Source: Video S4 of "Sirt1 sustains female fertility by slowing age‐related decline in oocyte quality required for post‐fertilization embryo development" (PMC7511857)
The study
The authors delete exon 4 of Sirt1, part of the catalytic domain of this NAD+-dependent deacetylase, only in growing mouse oocytes (Zp3-Cre; Sirt1 f/f, called OoSirt1ΔEx4/ΔEx4). They compare young and aged females with controls (OoSirt1+/+) for fertility, oocyte quality and embryo development.

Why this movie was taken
It is one of four example movies of meiosis I in culture (young and aged, control and mutant). This one shows a live, denuded oocyte from an aged OoSirt1ΔEx4/ΔEx4 female; exact age is not given for the movie (other aged groups were about 10-12 months). Oocytes were collected in IBMX, which holds them before germinal vesicle breakdown (GVBD), then released to mature. Red: H2B-RFP, chromosomes. Green: SiR-tubulin, microtubules. Grey: brightfield. Single panel, confocal. Clock in h:min, 00:00 to 17:15, about 15 min per frame; the related figure counts time from GVBD, but whether this clock does is not stated. No scale bar in the frames shown.

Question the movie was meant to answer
How do the microtubules and chromosomes of this oocyte behave over time during maturation in culture, and how does the cell's shape change?

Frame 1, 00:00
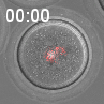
This is a fully grown mouse oocyte in its zona pellucida, stripped of cumulus cells, from an aged female whose oocytes lost SIRT1 catalytic function during growth. IBMX keeps cAMP high and CDK1 inactive, so the oocyte stays in prophase I. Once it is washed out, CDK1 normally drives GVBD and chromosome condensation. Mouse oocytes lack centrioles, so many acentriolar microtubule-organizing centres then build a spindle around the bivalents. An actin network moves the spindle to the cortex, the homologues separate, and a very unequal division sheds a small polar body. The movie probes whether these steps stay orderly when age and SIRT1 loss coincide; without its controls, one cell cannot separate the two causes.

The oocyte is now at the start of maturation, probably with its germinal vesicle still intact. It is round, with no polar body. H2B-RFP marks clumped chromatin near the cell centre, spanning just under a third of its diameter, close to the span of a germinal vesicle, and not gathered on a plate. Part of it surrounds a small pale body that fits a nucleolus, although no nuclear outline is resolved and very recent breakdown cannot be excluded. SiR-tubulin shows no signal inside the cell, so spindle assembly has not visibly begun.

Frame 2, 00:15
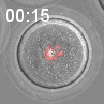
The oocyte is still in late prophase or at the very threshold of GVBD, and its chromatin is moving within what is probably an intact nucleus. The H2B-RFP clumps have shifted into a rough, broken ring around the cell centre and span slightly less than before, though one blurred view cannot separate true gathering from rotation or a focus change. In other mouse oocytes, actin disruption with cytochalasin D dampens chromatin movement in the prophase nucleus (PMC8977058), so cytoskeletal agitation of the nucleus could explain motion this early, before any spindle.

At the middle of the ring, the pale body is now clearly refractile, with a bright rim and dark core, and chromatin hugs it. This fits the surrounded nucleolus of late germinal-vesicle oocytes, in which heterochromatin encircles a nucleolus that no longer works as one (PMC11503394). GVBD remains undated. SiR-tubulin shows no aster or spindle inside the cell. Cytoplasmic granules have changed places, while the oocyte stays round, with no sign of cortical bulging or division.

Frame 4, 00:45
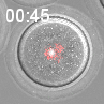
The oocyte is still at the threshold of meiotic resumption: its chromatin has shifted but has not been gathered by a spindle. H2B-RFP now forms two loose groups, one hugging the refractile body and one set off to its side, with no clear tightening of the total span over half an hour.

The body itself persists in the same central place, passing from a rimmed, dark-cored look to one solid bright spot. A dense sphere acts as a small lens, so slight vertical drift could explain that change without any change in its substance. Its persistence with chromatin around it fits a nucleolus, which in mouse oocytes comes apart around GVBD, so the nucleus is probably still intact or only just opening.

SiR-tubulin shows at most a faint speck beside the chromatin, no stronger than specks outside the cell, so spindle assembly is not yet detectable. The cell stays round.

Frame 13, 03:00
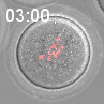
The oocyte has resumed meiosis, and its chromosomes have first gathered, then spread apart. The nucleolus-like body is still bright at 01:15 and gone at 01:30, placing GVBD most likely around then, though a focus shift could hide it and in mouse the chromatin-coated nucleolus can outlast the envelope for some time (PMC11503394). Clock zero is therefore probably not GVBD. Between 01:15 and 01:45 the chromatin also makes a brief excursion, up to about a fifth of the way to the cortex, before recentring.

By 01:45 the H2B-RFP chromatin has condensed into a dense cluster a little over a fifth of the cell's diameter. It opens into a broken ring by 02:30, then at 03:00 separates into discrete bodies, probably bivalents or small groups, over about 40% of the diameter, two of them well apart. In other mouse oocytes, clumped chromosomes spread over the surface of a microtubule ball 1–2 hours after GVBD (PMC4418673). That may be happening here, but SiR-tubulin shows only faint specks among the chromosomes and no spindle, so the force is inferred. Whether the outlying chromosomes are abnormal depends on whether they later align. The cell stays round.

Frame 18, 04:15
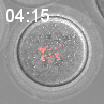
The oocyte is in prometaphase, roughly three hours after the probable GVBD, and its chromosomes are reorganizing around an open centre without yet forming a plate. The H2B-RFP bodies reshuffle until 03:45, with stragglers still outside the main group. By 04:00 they begin to form a loose ring, and by 04:15 it is a wide, broken one around a nearly chromosome-free middle. The two far outliers of 03:00 are no longer isolated, so their scatter was probably transient, although 15-minute gaps in one view prevent following individual bivalents.

Faint SiR-tubulin specks touch chromosomes at 04:00 and lie within the ring at 04:15. This modestly supports my earlier idea of a microtubule ball pushing bivalents outward, the arrangement other mouse oocytes use before biorienting them. Similar specks appear away from the chromosomes, and no bipolar spindle is visible, so weak labelling and delayed assembly cannot be distinguished. From 03:45 to 04:15 the group drifts slightly off centre, to about a sixth of the way to the cortex, too little to call spindle migration. The cell stays round and division has not begun.

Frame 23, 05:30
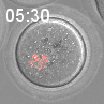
The oocyte's chromosome group has begun to leave the centre while its bivalents are still in a ring, about four hours after probable GVBD. The H2B-RFP group drifts slowly until 05:00, then shifts most by 05:15, and by 05:30 lies a little under halfway from centre to cortex. The outliers of 04:30–04:45 are no longer apparent and the ring is somewhat tighter, so the chromosomes are travelling together, probably held by a shared microtubule structure.

SiR-tubulin specks recur among the chromosomes and are more numerous at 05:00 and 05:30. This strengthens the case for microtubules inside the ring, though no bipolar spindle is resolved. In other mouse oocytes, actin moves the spindle outward, so this could be early migration. However, dark cytoplasmic patches shift in a similar direction, so cytoplasmic flow or cell rotation may contribute. Failure to align cannot be concluded: a chromosome belt viewed along the spindle axis would also look like a ring. The cell remains round.

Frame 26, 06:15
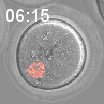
About five hours after probable GVBD, the oocyte has drawn its bivalents into a tighter, more continuous belt and carried them further out. The H2B-RFP group moves steadily from a little under half to nearly two-thirds of the way from centre to cortex. The gaps in its ring close by 05:45. One body protrudes on the cortical side at 05:45 and 06:00, but is not distinct at 06:15, so lasting misalignment is not shown.

A SiR-tubulin speck sits inside the ring at 06:00 and several lie among the chromosomes at 06:15. This fits a spindle seen roughly end-on, with the now off-centre hole perhaps reflecting tilt, but its poles remain unresolved. Dark cytoplasmic patches again shift in a similar direction and by a similar amount, so actin-driven migration cannot be separated from bulk flow or rotation. By 06:15 the cortex nearest the chromosomes looks slightly flattened, possibly an early change in cortical tension; there is no bulge or furrow.

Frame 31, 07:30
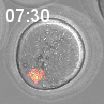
About six hours after probable GVBD, the oocyte appears to be turning its chromosome belt into a filled plate close to the cortex. The H2B-RFP ring loses its open middle by 06:45 and is a compact disc from 07:00. In other mouse oocytes, bivalents move from a surface belt into the spindle as kinetochore attachments mature. That probably happens here, although tilt could also close the hole. SiR-tubulin now dots most of the disc, most densely at 07:30, suggesting more microtubules among the chromosomes, but no poles are resolved.

Outward travel is fastest until 06:45, then slows about three-quarters of the way to the cortex. Dark cytoplasm follows, so flow remains a possible contributor.

A body on the central side appears only at 07:00, but one on the cortical side persists from 06:45, possibly a bivalent not yet aligned. The cortex has flattened on both sides of the chromosome-bearing end, which now looks blunter and slightly tapered, without a bulge or furrow. The homologues have not visibly separated.

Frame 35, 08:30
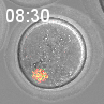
About seven hours after probable GVBD, the oocyte is holding its chromosomes together near the cortex, probably in late prometaphase or metaphase I. The H2B-RFP disc stays compact about three-quarters of the way out, so outward travel has paused. In other mouse oocytes, bivalents spend this period correcting their kinetochore attachments before APC/C activation releases the homologues.

The cortical-side body remains distinct through 08:00, but from 08:15 only a small nub is left. It was probably a bivalent joining the main group, although rotation or a focus change could hide it; lasting misalignment remains unproven. SiR-tubulin dots more of the disc and, by 08:30, its edges, which favours a denser spindle around the chromosomes. Still, no poles are resolved, so neither bipolarity nor a true metaphase plate can be confirmed.

The oocyte looks rounder by 08:30, with the flattening weaker, so that shape change was partly reversible and not a steady approach to polar-body extrusion. The homologues have not visibly separated.

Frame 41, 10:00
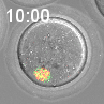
About eight and a half to nine hours after probable GVBD, the oocyte is still holding its homologues together while microtubules build up around them. SiR-tubulin now overlaps most of the compact H2B-RFP disc, and from 09:30 it extends past the chromosome edges. By 10:00 it fringes two opposite sides, which could be the ends of a short or tilted spindle lying roughly along the nearest cortex, but no focused poles are resolved.

The cortical-side nub is distinct again at 08:45 and at 09:30–09:45, so my suggestion that this bivalent had joined the group by 08:15 was premature. It is no longer separate at 10:00, though rotation could still hide it. In other mouse oocytes, unstable attachments can keep the spindle checkpoint active and delay APC/C; checkpoint activity cannot be seen here.

The chromosomes stay about 70–75% of the way to the cortex, so migration remains paused. The oocyte has rounded up fully by 10:00, its earlier flattening gone, without a bulge, furrow or anaphase.

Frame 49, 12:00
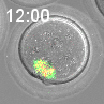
The oocyte has probably entered anaphase I, about 10.5–11 hours after probable GVBD. From 10:45 to 11:45, SiR-tubulin forms two stable caps on opposite sides of the compact H2B-RFP mass. This supports my tentative 10:00 reading: a bipolar spindle lying roughly along the nearest cortex, in a metaphase-like hold. Between 11:45 and 12:00 the chromatin abruptly stretches along that axis into two linked masses, as expected when APC/C activates separase and cohesin on the arms is cleaved. H2B-RFP still bridges them; early separation, lagging chromosomes and blur cannot be told apart.

At the same time, the cortex beside the spindle moves in over a broad arc, with a sharp notch near its middle and a thin lip standing out beside the notch. This is probably an actomyosin furrow responding to midzone signals. Most mouse oocytes begin anaphase I with the spindle perpendicular to the cortex; oblique or parallel ones furrow early, only on the nearby side, and divide nearly equally unless one end migrates into the cortex and makes it protrude (PMC6168559). Apparent orientation depends on the view, and no polar body has formed yet.

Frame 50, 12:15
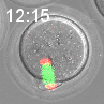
The oocyte has pulled its homologues apart and swung the spindle from lying along the cortex to nearly perpendicular to it, all within 15 minutes. H2B-RFP now marks two compact plates, their centres more than twice as far apart as at 12:00 and nearly 40% of the cell's diameter. One stays in the cytoplasm, while the other sits against the outer membrane of a small, shallow protrusion that arose where the cortex had indented. This resolves the parallel-spindle risk I raised: rotation has directed one set into a small future polar body.

Dense SiR-tubulin fills the gap between the plates and crosses the base of the protrusion, as expected of an anaphase midzone whose sliding microtubules elongate the spindle. The turn itself fell between frames and its force is not visible. In other meiosis I oocytes, falling CDK1 activity triggers formin-made actin that drives the anaphase spindle into the cortex (PMC6168559); in meiosis II, furrow ingression together with attraction of chromosomes to the cortex turns it (PMC8448345). Either could act here.

The H2B-RFP bridge is gone and no clear laggard remains, favouring normal early separation at 12:00, although small fragments or chromosome-number errors would be missed. Microtubules still span the neck, so cytokinesis is incomplete.

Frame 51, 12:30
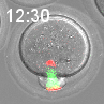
The oocyte has finished pulling its homologues apart and is now remodelling the cortex around the midzone to form the first polar body. The two H2B-RFP plates are no farther apart than at 12:15, so most spindle elongation fell between 12:00 and 12:15. The protrusion has filled into a rounded dome, mainly because its base moved inward; its outer membrane barely advanced. The oocyte cortex flanking the base has flattened, and the neck now sits about midway between the plates, where midzone signals normally position the actomyosin ring.

SiR-tubulin has withdrawn from the oocyte-side plate but still reaches the polar-body plate, and it is narrower at the neck. This probably reflects disassembly of microtubules near the retained chromosomes while midzone bundles persist and begin to be squeezed, though spindle tilt out of focus could exaggerate the asymmetry. The retained chromosomes stay compact, with no obvious laggard. Microtubules still cross the neck, so the polar body is not yet sealed off.

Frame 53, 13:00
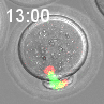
The oocyte has moved from anaphase into late polar-body extrusion, and its division apparatus is now shortening and bending. The two H2B-RFP sets are about a quarter closer together than at 12:30. The retained set moves toward the neck while the oocyte's flattened cortex rounds out again, probably as cortical tension relaxes. The polar body widens into lobes at 12:45, then lies flatter against the oocyte by 13:00. Its chromosomes, once a plate on the outer membrane, first tilt and then shift to one side, so rotation within a cramped perivitelline space may also shorten their apparent separation.

SiR-tubulin again overlaps the retained chromosomes, so the withdrawal I described at 12:30 was temporary or a tilt effect, not lasting disassembly. In other mouse oocytes these chromosomes stay condensed and build a meiosis II spindle directly; regrowth here would fit but is unproven. The microtubule bundle still crosses the neck, barely narrower, so abscission is not visible.

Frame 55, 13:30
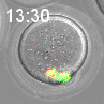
The oocyte no longer shows a clearly separate polar body: extrusion is either regressing or the polar body has rolled above or below the oocyte. By 13:15 most of the polar body's outline has gone, leaving a faint crescent on one side, and the oocyte's edge has moved outward into the space beside it. By 13:30 both H2B-RFP sets lie largely within that outline, closer together and on an axis swung roughly parallel to the cortex. No cortex is visible between them.

Regression would fit, because a furrow can reopen if the actomyosin ring or midbody fails before abscission, and no abscission was seen. But the crescent and swinging axis also fit a polar body overlapping the oocyte in projection, so my "late polar-body extrusion" at 13:00 is less secure.

SiR-tubulin still links the sets and now covers most of the retained chromosomes. This could reflect early meiosis II spindle growth or a tilted midzone. The chromosomes have not visibly decondensed or merged.

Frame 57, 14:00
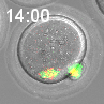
The oocyte has kept its polar body, and the two daughters now look like separate compartments, so the regression I raised at 13:30 is unlikely. The polar body probably rolled into overlap and back out. Its outline partly re-emerges by 13:45, and by 14:00 it is a small rounded body with a notch at its base. The H2B-RFP sets are nearly twice as far apart, mainly because the polar-body set moved while the retained set stayed near the cortex.

SiR-tubulin no longer spans the gap, consistent with midzone breakdown and probable abscission, though a thin midbody or out-of-focus bridge could be missed. The polar body still holds dense microtubules. Around the retained chromosomes, SiR-tubulin now forms an elongated body roughly parallel to the cortex, favouring an early meiosis II spindle without chromosome decondensation. A small H2B-RFP body beside this set at 13:45 remains at its edge at 14:00, perhaps a chromosome not yet gathered in.

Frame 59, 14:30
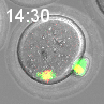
The oocyte is aligning its retained chromosomes on a new meiosis II spindle, without an interphase. At 14:00 H2B-RFP was spread along almost the whole microtubule body. By 14:15 it concentrates toward the middle, and by 14:30 it forms a compact mass across it, with SiR-tubulin extending beyond on two opposite sides, parallel to the cortex. This strengthens my early meiosis II reading and suggests a bipolar spindle congressing its chromosomes. In other mouse oocytes, CDK1 activity rises again after anaphase I and supports this, before the cell waits at metaphase II.

The small H2B-RFP body facing the polar body is still separate at 14:15 but not at 14:30, so it may have joined the plate. A thin H2B-RFP extension toward the cortex and a few specks on the opposite flank mean alignment is not clearly complete.

The polar body now sits farther along a smoother oocyte cortex, still full of microtubules. No SiR-tubulin bridge is seen, supporting separation, though abscission itself remains unresolved.

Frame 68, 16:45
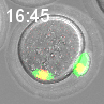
The oocyte has settled into what looks like metaphase II, with a bipolar spindle held at the cortex and no sign of progress into anaphase II. Microtubules become clearer on both sides of the chromosomes by 15:30, and the spindle ends modestly longer, about a third of the cell's diameter. H2B-RFP stays one compact mass across its middle. The thin extension of 14:30 is gone by 15:00, so it was not a lasting misaligned chromosome. Blur still prevents judging whether every chromosome is aligned or correctly counted.

In vertebrate oocytes, EMI2 inhibits APC/C and so holds metaphase II until fertilization (PMC11811201), which probably explains this hold. The spindle lies along the cortex with a slight tilt, the usual resting orientation in mouse.

Spindle and polar body drift apart along the cortex until about 15:15, then hold their distance. The polar body has stretched along the oocyte surface, its chromatin still condensed, and SiR-tubulin fills about half again as much of it as at 14:30, so its microtubules are not simply dying away. Its persistence makes furrow regression still less likely. The oocyte is slightly oval, about 6–8% longer than wide and flatter where the polar body rests.

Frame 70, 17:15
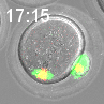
The oocyte is still holding in what looks like metaphase II, and the movie ends without any sign of anaphase II. The spindle keeps its length and its slightly tilted position along the cortex. H2B-RFP remains one mass across its middle, with small fringes past the microtubules on the central and cortical sides, as expected of a plate seen side-on. Cytoplasmic granules keep changing places while the spindle stays put, so it is probably anchored, in other mouse oocytes by cortical actin and Arp2/3-driven streaming.

The polar body's chromatin looks smaller at 17:15, but this is a single frame and could be rotation.

Overall, this aged mutant oocyte completed meiosis I about 11 hours after probable GVBD, within the usual range for mouse, with a strongly asymmetric division. That does not exclude aneuploidy, and one cell without controls cannot show what SIRT1 loss or age contributed.

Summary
A mouse oocyte must discard half its homologous chromosomes while keeping nearly all its cytoplasm, so it builds an acentriolar spindle, moves it to the cortex and divides unequally. This oocyte kept a nucleolus-like body until 01:15, and it was gone by 01:30, the probable time of GVBD. Its chromosomes clustered by 01:45, scattered by 03:00, and formed a ring around 04:15. That group drifted outward from about 04:00 and travelled fastest from 05:00 to 06:45, though bulk flow or rotation may have contributed, and became a compact disc about 70–75% of the way to the cortex. Microtubules accumulated around it, forming two caps by 10:45. Anaphase began between 11:45 and 12:00, and by 12:15 the spindle had turned and one chromosome set lay in a small protrusion. The polar body overlapped the oocyte around 13:30 and reappeared by 14:00. A second spindle then assembled without chromosome decondensation and held in apparent metaphase II to 17:15, an arrest that EMI2 maintains in vertebrate oocytes (PMC11811201).

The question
The movie answers it partly. Chromosome behaviour is clear in outline: scatter (03:00), ring (04:15–06:15), disc (07:00–11:45), separation (12:00–12:15) and a single mass on the second spindle (14:30–17:15). Microtubules are followed well only from about 10:00; before that, SiR-tubulin shows specks, so early assembly and bipolarity cannot be judged. In the paper's example controls, young and aged, more SiR-tubulin lies among the chromosomes by 04:30, while the young mutant shows little. With one cell per group and unknown dye loading, that is not evidence of delay. Anaphase first appears at 09:30 in the young control, 11:00 in the aged control and 13:15 in the young mutant, so this oocyte falls within their spread. It stays round apart from a reversible flattening (06:15 to about 09:30), indents at 12:00, extrudes a small polar body and ends slightly oval. Blur and 15-minute gaps hide individual chromosomes and abscission. Single examples cannot reveal effects of SIRT1 loss or age.

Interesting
First, the spindle lay roughly parallel to the cortex until anaphase, then turned within 15 minutes as the cortex beside it indented (11:45–12:15). The young mutant's spindle behaved similarly. The turn is fairly certain, its mechanism a guess: furrowing, or the formin-driven actin that pushes anaphase spindles into the cortex and rescues asymmetry in oblique ones (PMC6168559). Faster 3D imaging with actin and myosin II reporters, comparing ROCK and formin inhibition at anaphase onset, would separate them.

Second, a body on the cortical side of the disc stayed distinct at intervals from 06:45 to 09:45, and anaphase came two hours after it was last seen. It could be a late-aligning bivalent held by the checkpoint, but rotation could mimic this, so confidence is low. Kinetochore tracking with MAD2, then chromosome counts, would tell.

Third, the polar body still held abundant microtubules at 17:15, over three hours after probable separation, and their labelled area grew after 14:30, whereas the young control's polar body lost most of its signal by about three and a half hours after extrusion. They could be a midzone remnant, new polymer or dye-stabilized microtubules. Their persistence is clear, their origin unknown. EB3 imaging without the dye and fixed tubulin staining would distinguish these.

